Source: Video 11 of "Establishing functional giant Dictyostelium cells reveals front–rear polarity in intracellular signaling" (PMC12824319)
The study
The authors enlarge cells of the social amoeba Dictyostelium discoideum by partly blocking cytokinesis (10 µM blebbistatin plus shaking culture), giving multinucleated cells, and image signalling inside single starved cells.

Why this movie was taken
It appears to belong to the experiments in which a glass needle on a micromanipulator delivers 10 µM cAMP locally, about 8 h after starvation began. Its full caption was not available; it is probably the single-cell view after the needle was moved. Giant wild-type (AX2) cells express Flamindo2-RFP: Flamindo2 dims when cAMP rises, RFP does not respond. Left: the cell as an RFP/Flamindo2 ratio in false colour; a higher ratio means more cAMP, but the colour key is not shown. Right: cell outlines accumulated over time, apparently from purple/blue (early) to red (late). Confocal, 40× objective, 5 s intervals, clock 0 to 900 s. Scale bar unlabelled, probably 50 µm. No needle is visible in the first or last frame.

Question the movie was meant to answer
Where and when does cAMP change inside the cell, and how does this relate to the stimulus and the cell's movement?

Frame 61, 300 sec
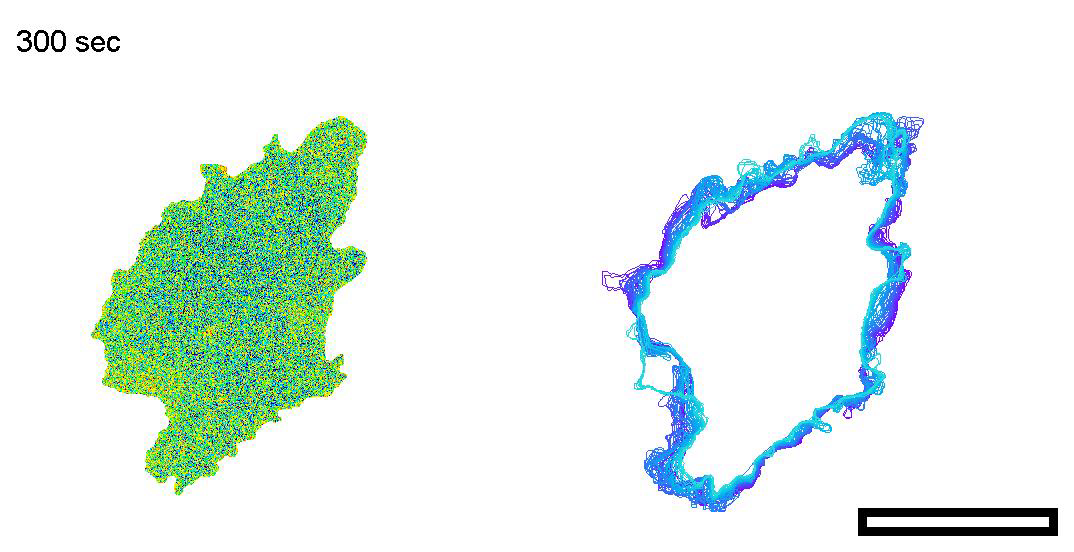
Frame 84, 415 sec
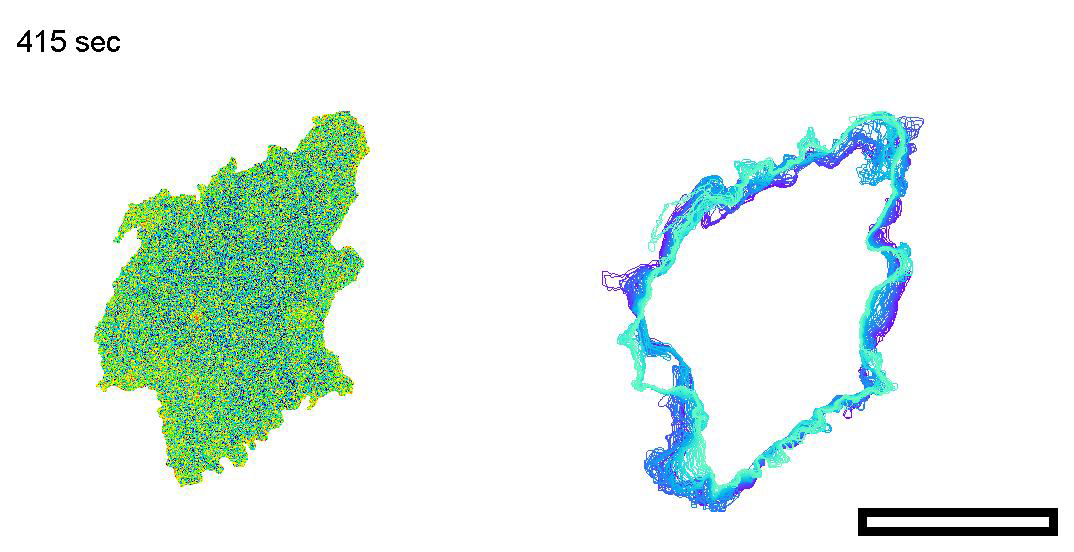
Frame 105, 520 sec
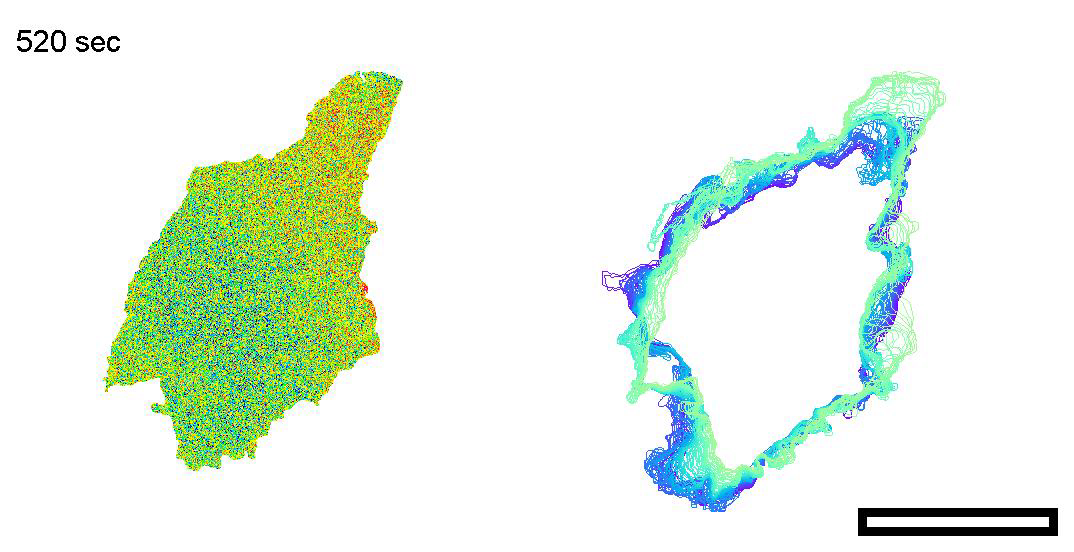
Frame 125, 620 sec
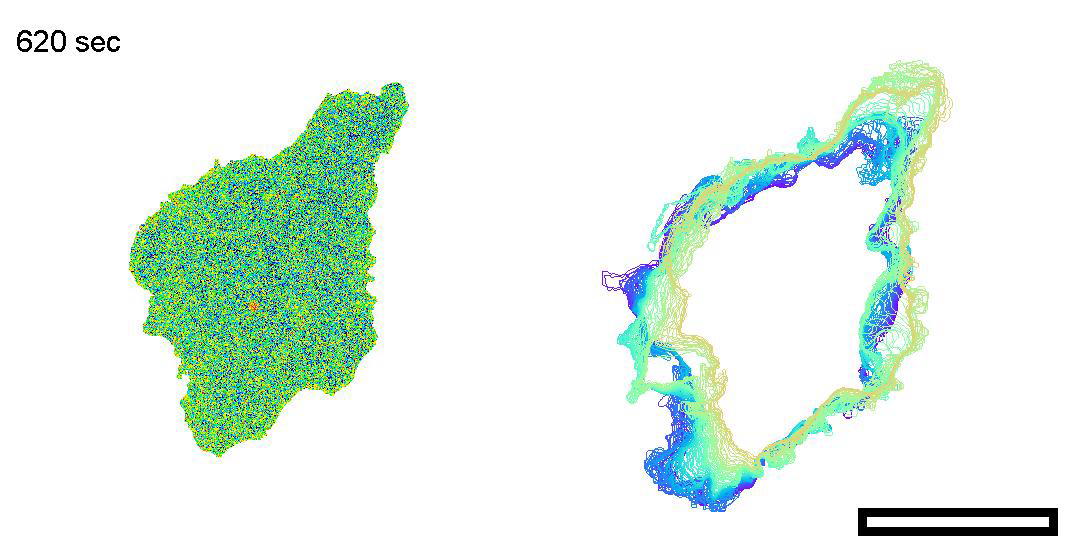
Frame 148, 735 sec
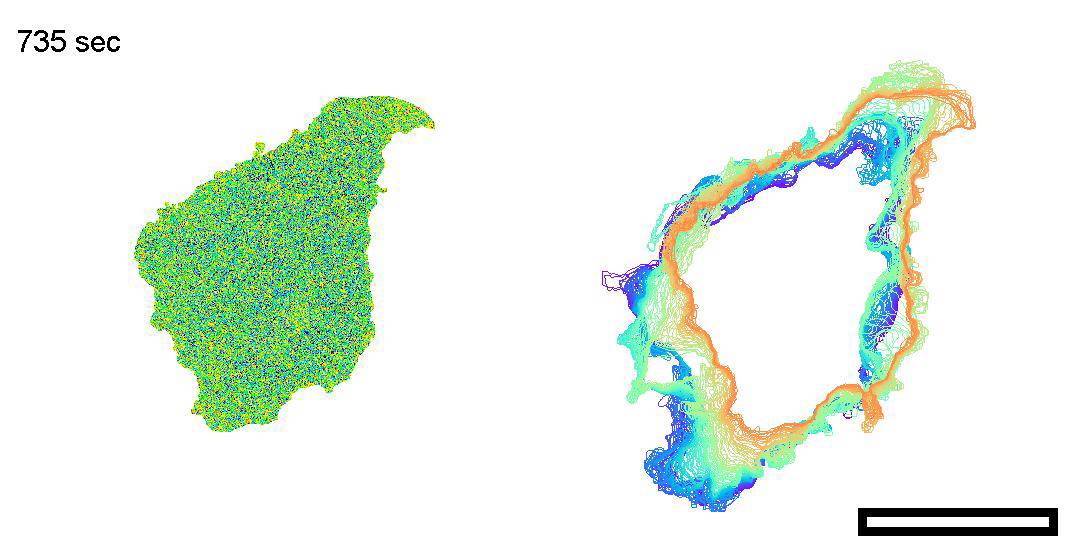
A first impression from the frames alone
A directional cAMP pulse crosses part of one shared cytoplasm more slowly than free diffusion, and moves with a protrusion. Frames: the ratio rises at the lobe tip from about 415 to 435 s, fills the lobe by 460 to 485 s, covers the right flank by 510 to 520 s and is largely gone by 590 s. The lobe lengthens over the same period, and the left body rises only modestly. Established: starved cells can produce cAMP regeneratively through cAR1 and ACA. Inference: the rise is too slow and too graded for unhindered spread from one brief source, so synthesis with breakdown, or a slowly spreading outside signal, probably sets its pace. This shows that one cytoplasm can hold a cAMP-active and a quieter region.

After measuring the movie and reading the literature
Slow cAMP pulse sweeps a giant amoeba
In one giant amoeba a chemical signal starts where the cell reaches toward a cAMP needle and moves slowly into the body, cells around it pulse later, and this one pulse does not fade from the rear first as the paper's rule says.

The pulse is real, in one cell. The cAMP ratio rises at the tip of the upper-right lobe from about 420 s, fills the lobe, runs along the right flank and is gone by about 590 s. Half-rise moves from 438 s near the tip to 489 s at 52 um, about 0.7-0.8 um/s along the cell; the far body then rises almost together. Height falls about threefold between 25 and 77 um. The lobe that is hot at 500 s is among the coolest parts at 620 s with much the same shape, which argues against a thickness or edge effect.

Mechanism is untested: outside cAMP was not imaged, and there are no mutants or uncaging. The first reader's proposed test, arrival against distance, does not decide it. A distance-squared law fits almost as well as a line over 0-40 um (3.0 against 2.3 s) and less well over 0-60 um (7.6 against 3.3 s), after correcting an error in a check.

The full field, Video 10, adds context. The needle marker lies just beyond the lobe, and surrounding cells also pulse in order of distance. Their straight-line speed, 1.7 um/s, overlaps the giant's 2.0 um/s. That and the early flank edge favour local synthesis in response to outside cAMP. Against it, neighbours rise later than the giant in 6 of 6 distance bins, by 15-51 s. The giant may be feeding them, and a wave carried inside the cell remains possible. Protrusion and tip signal start together within sampling.

Most of this is the paper's own result: front-to-rear propagation near 3 um/s, individual values down to 2.0, slower than diffusion, with synthesis starting at the stimulus. Graded rises repeat in 3 of 3 other pulses.

One detail differs. The authors cite Videos 8-11 for decay that 'consistently initiates from the rear', and Fig. 4e marks upper right as the direction of movement. Here half-fall is 566-571 s over the first 57 um from the leading tip and 574-589 s beyond. Two of four fall measures show a significant delay toward the rear and two do not; none is rear-first. The same kind of measurement finds rear-first decay in Videos 9 and 3, so 2 of 4 pulses obey the rule. In Video 4 decay starts where the rise started, which the paper concedes. This is therefore a single exception, not a new rule. It should be tested by mapping decay in several giants while the needle is moved from rear to front, with outside cAMP imaged.

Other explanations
(1) Self-propagating wave within the cytoplasm (25%). For: linear arrival somewhat better over 0-60 um; giant leads neighbours in 6 of 6 bins. Against: height falls about threefold with distance; far body rises almost together; flank edge precedes interior.
(2) Slowed diffusion from a lasting or rising tip source, with breakdown (15%). For: graded height; distance-squared law fits almost as well over 0-40 um (3.0 against 2.3 s); the paper infers slow diffusion. Against: edge before interior; poorer fit over 0-60 um (7.6 against 3.3 s).
(3) Thickness, edge, bleaching or display artefact (5%). For: edges always read high, baseline drifts, colours saturate. Against: the same lobe is hot at 500 s and among the coolest parts at 620 s.
(4) Transfer from the touching neighbour as trigger: lobe tip was up by 430-435 s while a gap was visible; contact appears at about 445-475 s. Unlikely as trigger; later exchange untested.

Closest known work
Nearest: PMC12824319 (source, opened): same cells, probe and front-to-rear spread slower than free diffusion. The speed is not new: my straight-line 2.0 um/s equals its slowest single value (2.03, Table S5); only the path-based 0.7-0.8 um/s is lower, and is not the same measure. Left as new: this one pulse is not rear-first in decay.
PMC6478855 (opened in passages): waves through multicellular slugs at about 200 um/min; between cells, not within one.
Search abstracts only: PMC4938087 (population cAMP waves), PMC4872880 and PMC4726171 (slow cAMP diffusion in other cells), PMC5391016 (phosphodiesterase-shaped cAMP), PMC5445419 (cyclase at the rear).

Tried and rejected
Distance-squared residuals of a check withdrawn as a script error (recalculated above). The giant's lead over neighbours was understated in my first draft; it is 15-51 s in 6 of 6 bins. Lobe traces in a check failed through missing values and were redone in a check. Early tip decay at 525 s rejected as neighbour contamination. 'Protrusion causes signal' rejected: onsets coincide within sampling. 'Front-first decay' narrowed to 'not rear-first', since 2 of 4 fall measures show no significant trend. Automatic speed for Video 9 discarded because two ends rise early. Video 10 colours calibrated to the main movie (held-out r 0.96), valid only within the giant's range.

